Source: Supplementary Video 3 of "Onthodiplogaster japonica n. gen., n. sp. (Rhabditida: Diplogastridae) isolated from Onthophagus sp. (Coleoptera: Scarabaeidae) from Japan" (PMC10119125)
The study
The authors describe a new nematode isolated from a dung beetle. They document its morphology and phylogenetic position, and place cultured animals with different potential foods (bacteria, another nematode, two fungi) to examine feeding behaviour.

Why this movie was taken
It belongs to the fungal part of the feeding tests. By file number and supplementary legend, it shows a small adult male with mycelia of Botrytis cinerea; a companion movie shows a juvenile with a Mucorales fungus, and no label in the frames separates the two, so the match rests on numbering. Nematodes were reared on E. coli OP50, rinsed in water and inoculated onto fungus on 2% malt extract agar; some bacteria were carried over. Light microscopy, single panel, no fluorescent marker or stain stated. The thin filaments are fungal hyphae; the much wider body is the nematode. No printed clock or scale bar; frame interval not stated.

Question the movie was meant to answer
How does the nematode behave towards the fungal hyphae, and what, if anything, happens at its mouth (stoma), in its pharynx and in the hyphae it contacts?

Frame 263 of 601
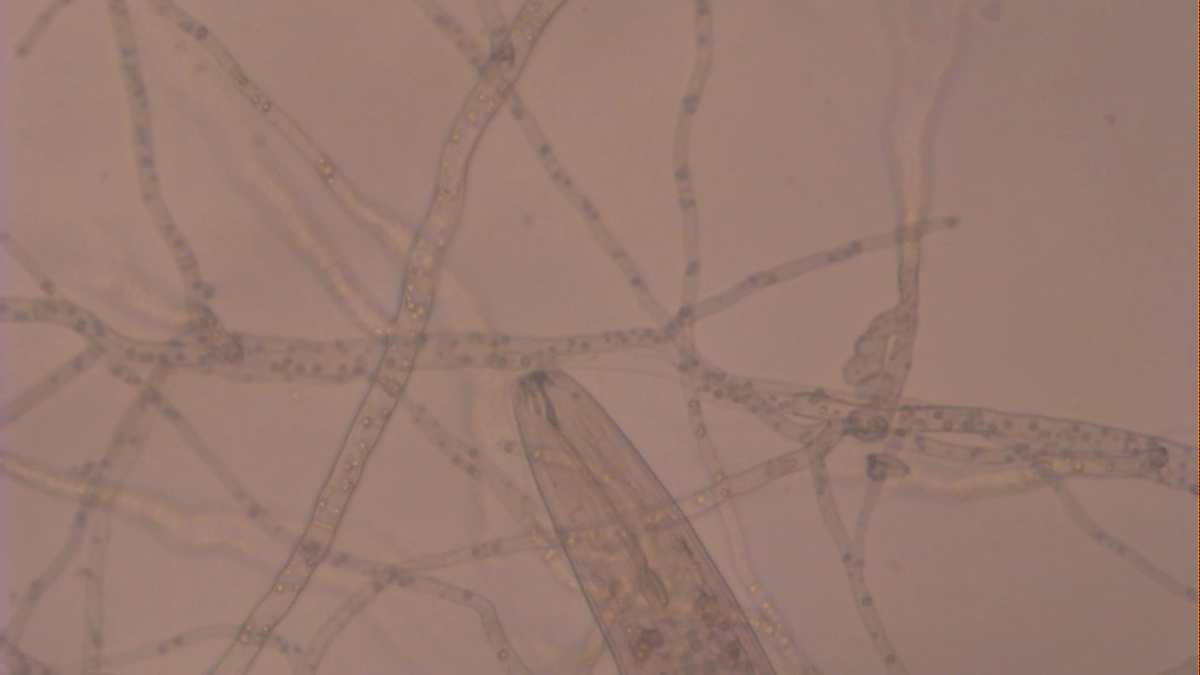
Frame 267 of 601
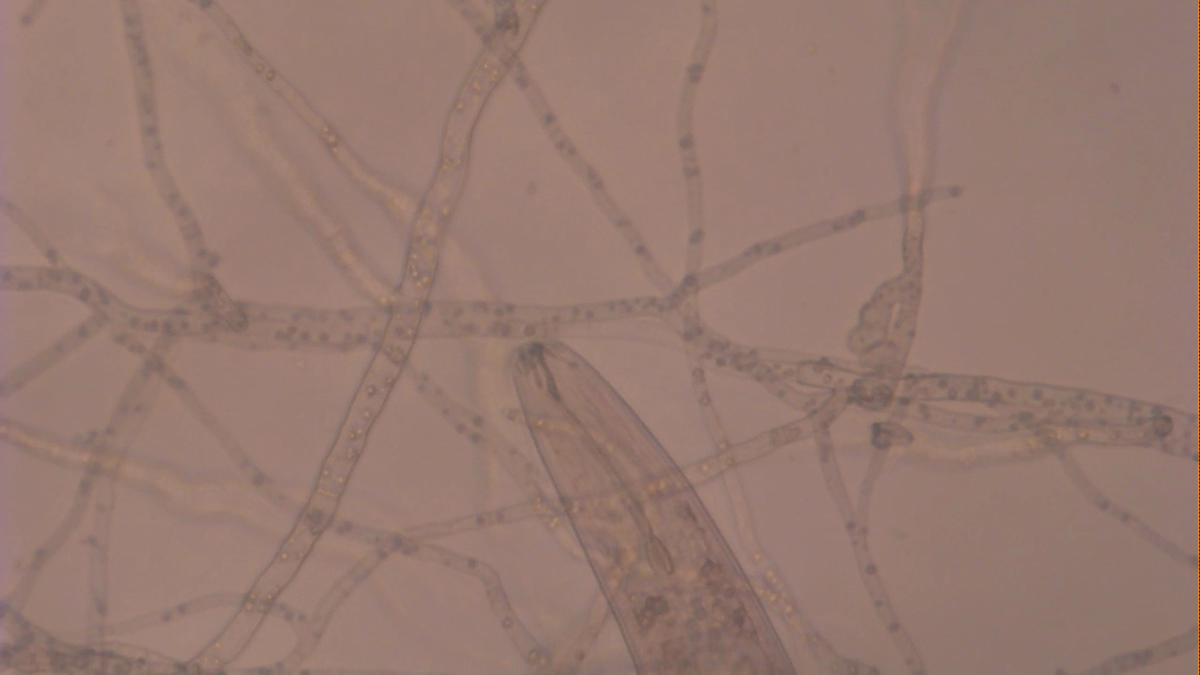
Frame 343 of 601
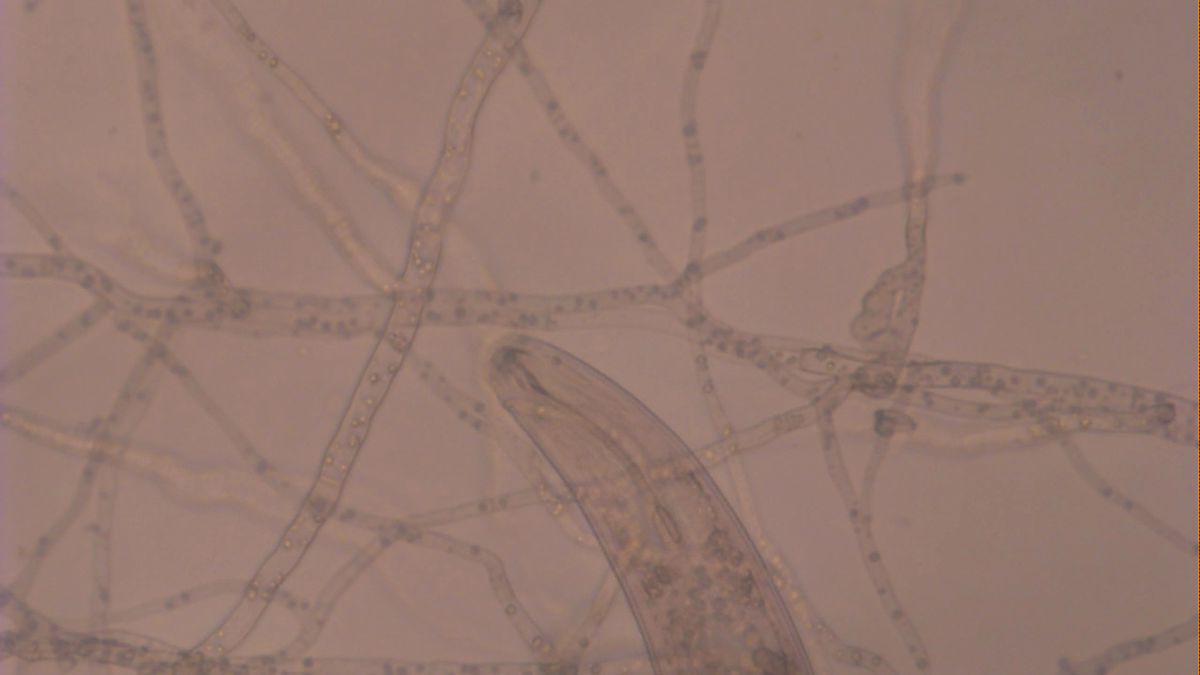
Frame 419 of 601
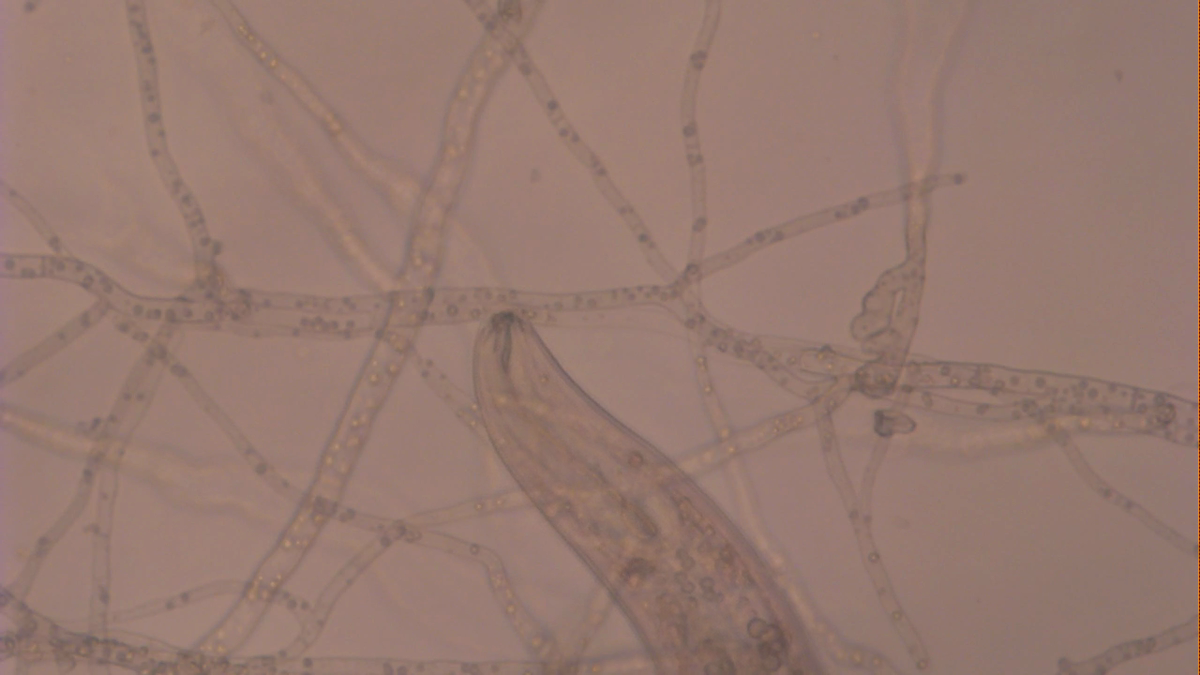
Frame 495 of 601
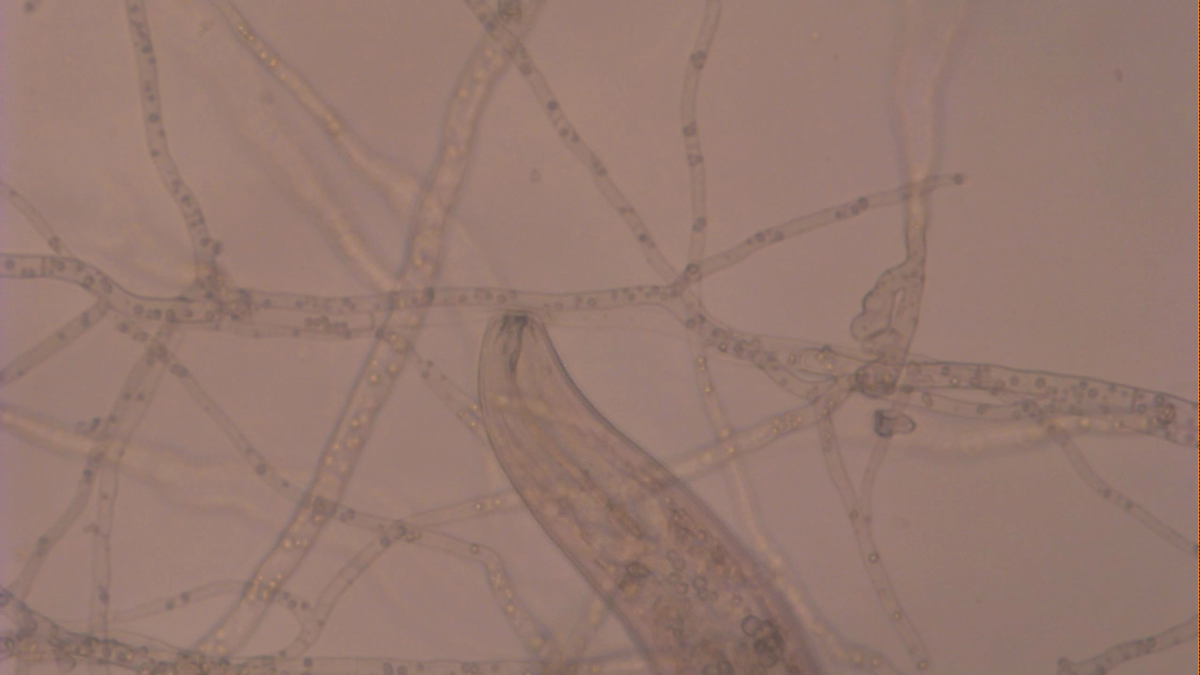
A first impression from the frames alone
A breached compartment that had stopped flowing empties abruptly once the male works at a new spot. With the male's mouth away from the second compartment (about frames 343-395), its granules hardly move and stay crowded behind the cross-wall, although it has been leaking to him since about frame 197. After he presses beyond the cross-wall, most granules between the cross-wall and the crossing go in one step near frame 419, and the stretch is clear by about frame 445. If the first hole had stayed open, pressure should have been largely spent and a sudden outflow would need strong suction. If granules or wound material plugged the first hole, turgor could have been kept and a fresh puncture would release it. So this pause and restart can separate two models of feeding, turgor-driven bleeding and pharyngeal suction, which steady flow cannot. The probable median bulb lumen opens with pushes here, so both may contribute.

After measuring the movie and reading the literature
Worm restarts draining a stalled fungal cell
In one film, a roundworm partly drained one cell of a fungal thread, the flow stopped and nothing leaked while its mouth was away, and after it settled at a new spot the rest left in two sudden jumps; why it restarted, by sucking, by released pressure or by a new hole, is not settled.

First, the limits. This is one stall and one restart in one compartment of one male. The cause cannot be tested here, and the timing test I could run did not support a clear link to lip pushes: 4 of 6 granule jumps followed an advance (2.2 expected, p=0.11), and only 2 of 7 advances at the last site were followed by a jump.

What is seen is sound. The male drains a broad Botrytis hypha divided by cross-walls; an intact hypha along its edge is a built-in control. The first compartment empties while the second stays still. From about frame 199 granules of the second compartment jump towards him several times. After the jump near 280 flow slows smoothly (time constant about 15 frames) and stops near 323. Slowing starts while the mouth is still in place, until about 301, so withdrawal alone did not stop it. For about a hundred frames granules only drift slightly backwards, and dark material sits at the old cross-wall.

He settles about 40 pixels along by frame 395. More than 20 frames pass without flow. Between 419 and 421 most granules go (correlation 0.24; three of three controls 0.96-0.99), including those on the side of the old hole. The rest creep forward and go at 439-441. The lumen brightens nearly to background while the neighbour does not change. The observation is confirmed, with two steps instead of one.

Retained turgor is possible but not favoured. The hyphal stack narrowed at the first breach in three of three usable windows, did not regain its starting width in the pause, and did not narrow at the step in three of three. Emptying may itself shift the width estimate upwards, so a small narrowing could be hidden. Suction would explain contents replaced at constant width. The probable bulb region changes with lip advance, but equally at strokes that moved nothing. A granule jump in the third compartment without mouth contact also favours contents simply coming free. I give suction about 0.5, turgor 0.25, freed contents 0.2.

The source paper reports only that contents reach the pharynx; its fungal-feeding drawings and micrographs are static. Neodiplogaster is already known to couple protraction with pharyngeal opening, and wounded ascomycete hyphae are known to plug septal pores. What is left as new is the time course of one stall and restart, which the other movies cannot repeat.

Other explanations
1. Retained or regained turgor released by a fresh puncture (first reader's option): 0.25. For: abrupt step after at least 20 frames of contact without flow; cross-wall at x~372 bowed towards compartment 2 after emptying; slight backward drift could be refilling. Against: no narrowing at the step, 3 of 3 windows, and no recovery of width to the starting value in the pause. The cross-wall already looked slightly bowed at 322-345, so bowing does not date pressure loss.
2. Snagged or gelled cell contents coming free, without a new hole: 0.2. For: compartment 3 granules jumped at 519-521 with the mouth off the hypha and about 90 px away, and 5 of 7 advances at the third site had no effect. Against: granules on the side towards the old hole also vanished at the step.
3. Focus, drift or video artefact: below 0.03. Against: 3 of 3 static controls.
Separate question, why flow stopped: not simply because the mouth left, since slowing began about 20 frames earlier; clogging, relaxation after one pulse, and pressure running down all remain possible.

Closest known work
Nearest: PMC4873264 (opened), Neodiplogaster acaloleptae. Protraction of the stoma coincides with opening of the anterior pharynx and cuts hyphae or prey; leaked prey contents are sucked with the stoma held open; Tylopharynx is described as cutting hyphae to suck out contents. Same: push coupled to intake. Left as new: the time course in one hyphal compartment, with stall, absence of leakage and restart at another site.
PMC5745230 (passages opened): turgor drives bleeding after wounding; Woronin bodies plug septal pores. Differs: septal pores, not a hole left by a feeder.
PMC10119125 (source, opened): contents move to the pharynx, nothing finer.
PMC6238071 (not opened; title and abstract only): stylet-feeding fungivores and fungal toxins. Seven searches gave nothing closer by title and opening. Older papers outside the open collection, such as Fürst von Lieven's on Tylopharynx, could not be read.

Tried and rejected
Focus or splice artefact: rejected. Emptying in a single step: rejected. Lip advance as trigger of jumps: not established, 4 of 6, p=0.11; 2 of 7 advances effective. Pharyngeal readout: head registration with automatic lip tip failed on many frames; body-registered bulb region shows change with lip advance, r=0.71, but no specificity to steps. Cross-wall bowing as a pressure clock: unreliable because of granules and the crossing hypha. Width window at x 478-500: occupied by the head, discarded. Right-side granule window 532-556: granule fraction hardly changed (0.169 to 0.159) because cross-wall material dominates it; correlation there fell to 0.63 at 421 and the direct view was used. Passage of granules across x~372 before frame 277: undecided.

